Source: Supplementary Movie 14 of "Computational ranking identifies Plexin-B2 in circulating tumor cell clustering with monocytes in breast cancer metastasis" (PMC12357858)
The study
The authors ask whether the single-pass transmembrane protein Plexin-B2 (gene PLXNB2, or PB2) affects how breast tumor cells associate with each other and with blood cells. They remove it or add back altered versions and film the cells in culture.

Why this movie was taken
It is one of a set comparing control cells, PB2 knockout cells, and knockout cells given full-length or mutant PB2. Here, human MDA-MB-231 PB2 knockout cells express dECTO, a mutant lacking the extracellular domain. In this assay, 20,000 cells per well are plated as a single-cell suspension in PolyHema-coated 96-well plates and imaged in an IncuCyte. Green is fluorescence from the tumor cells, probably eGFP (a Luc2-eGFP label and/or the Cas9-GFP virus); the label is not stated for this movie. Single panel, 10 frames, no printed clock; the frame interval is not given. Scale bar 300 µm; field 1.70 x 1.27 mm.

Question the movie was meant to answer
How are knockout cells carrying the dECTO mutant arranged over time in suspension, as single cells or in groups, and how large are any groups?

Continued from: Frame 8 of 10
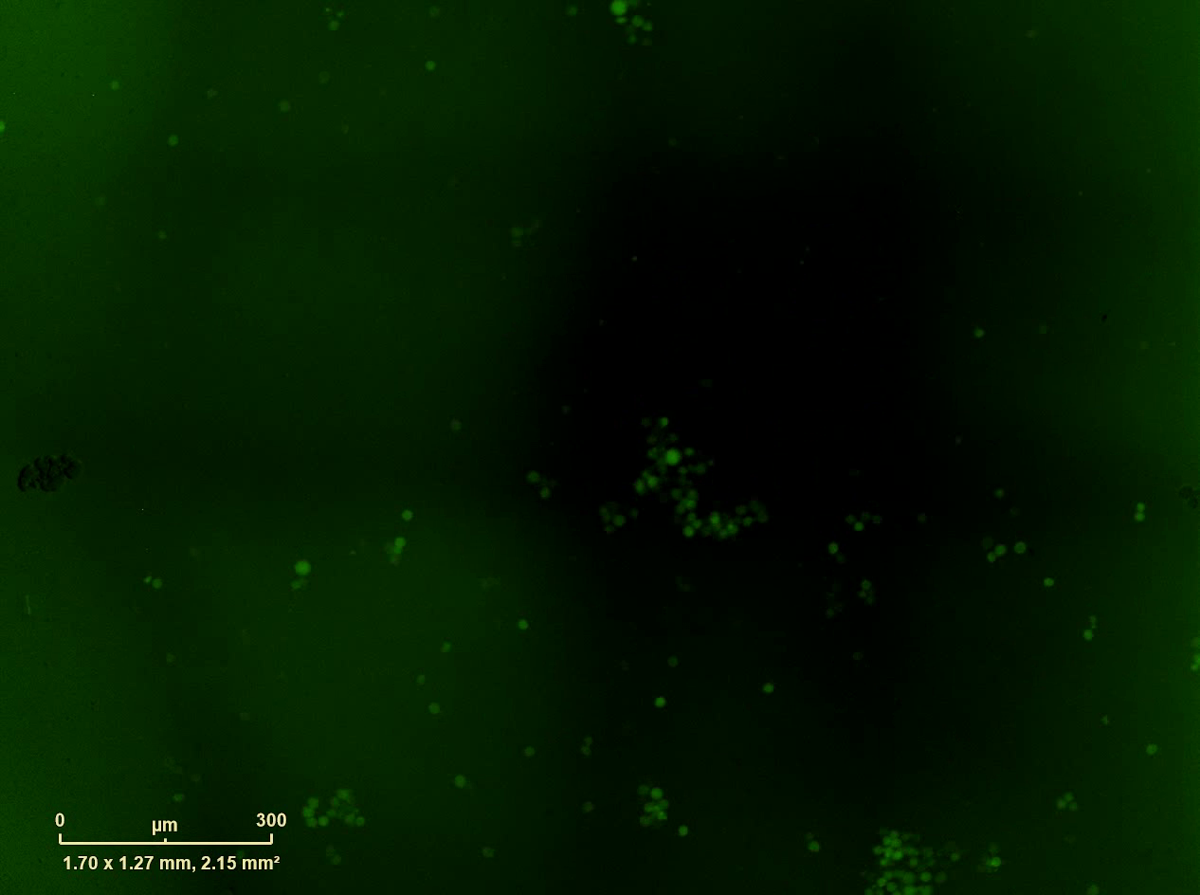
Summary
PolyHema denies these cells a floor to grip, so grouping depends on transport bringing cells together and on cell–cell bonds resisting separation. Times can only be given as frame numbers, and frame 10 repeats frame 9. In frame 1, the dECTO cells were mostly round singles, with a few touching pairs. By frame 2, about 80 lay in a loose patch, which lengthened to nearly 480 µm in frame 3 as neighbours linked on, folded into a band in frame 4 and broke in frame 5. A second patch of over 100 cells closed up in frame 5 and gave way to a chain, clump and curved band in frame 6. One group of about 40 cells around a large cell rounded up in frame 7 and opened into a bent band in frame 8, while the neighbouring chain had gone, probably carried away. In frame 9 the field held only small compact groups and singles. Visible cells fell by more than half after frame 5, at least partly because groups left the view. Weak, reversible adhesion plus drift fits best, though passive crowding may explain much of it.

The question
The dECTO knockout cells go from mainly single cells (frame 1) to a mixture of singles, small groups and large, loose, changeable collections. Small groups usually contain about 3 to 20 cells; larger ones hold roughly 40 to more than 100 and can extend 300–480 µm (frames 2–8). At the end (frames 9–10), the largest groups in view hold about 20 to 30 cells and span about 100 µm, beside smaller clusters and singles. They have overlapping cells but ragged outlines; none is a smooth ball. The movie answers arrangement and approximate size partly: counts are estimates, the view shifts, and groups leave the field.

It cannot by itself show whether dECTO changes clustering. The matched control field also passes through loose sheets of round cells, but ends with a group of several hundred. The knockout field forms groups of hundreds by frames 6–7, then loses them from view and ends with small clumps, as here. One drifting field per condition cannot rank them. In other work, full-length Plexin-B2 binds itself between cells and moderately aids aggregation (PMC1215486), and a mutant without the extracellular domain barely rescued knockout stem-cell colonies (PMC8517024), so limited bonding would be plausible here.

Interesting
1. Groups lengthen, break and re-form, like a collection with weak bonds and little contractile tension (frames 3–8). Confidence is high for the rearrangement, low for the cause, since control groups also look loose early on. Gentle controlled shear, with and without CD44 or ICAM1 blockade, and comparison with inert beads would separate bonding from passive collection.

2. One large cell, about 20–25 µm wide, stays within a group of roughly 30 to 40 cells (frames 5–8) that changes shape more than number. It could be a polyploid cell that offers more contact area, a tight doublet, or a chance member. Confidence in any seeding role is low. DNA and membrane staining, then tracking many large and ordinary cells, would test it.

3. Single cells stay put more often than grouped cells. Over each step from frame 6 to 8, about 30–40% of isolated cells stayed within 7 µm, against about 10% of grouped cells. They may be caught on flaws in the coating, so some could stay single because they never meet others. Confidence is moderate. Repeating the assay in low-attachment plates or hanging drops, with mapped stationary positions, would test this.

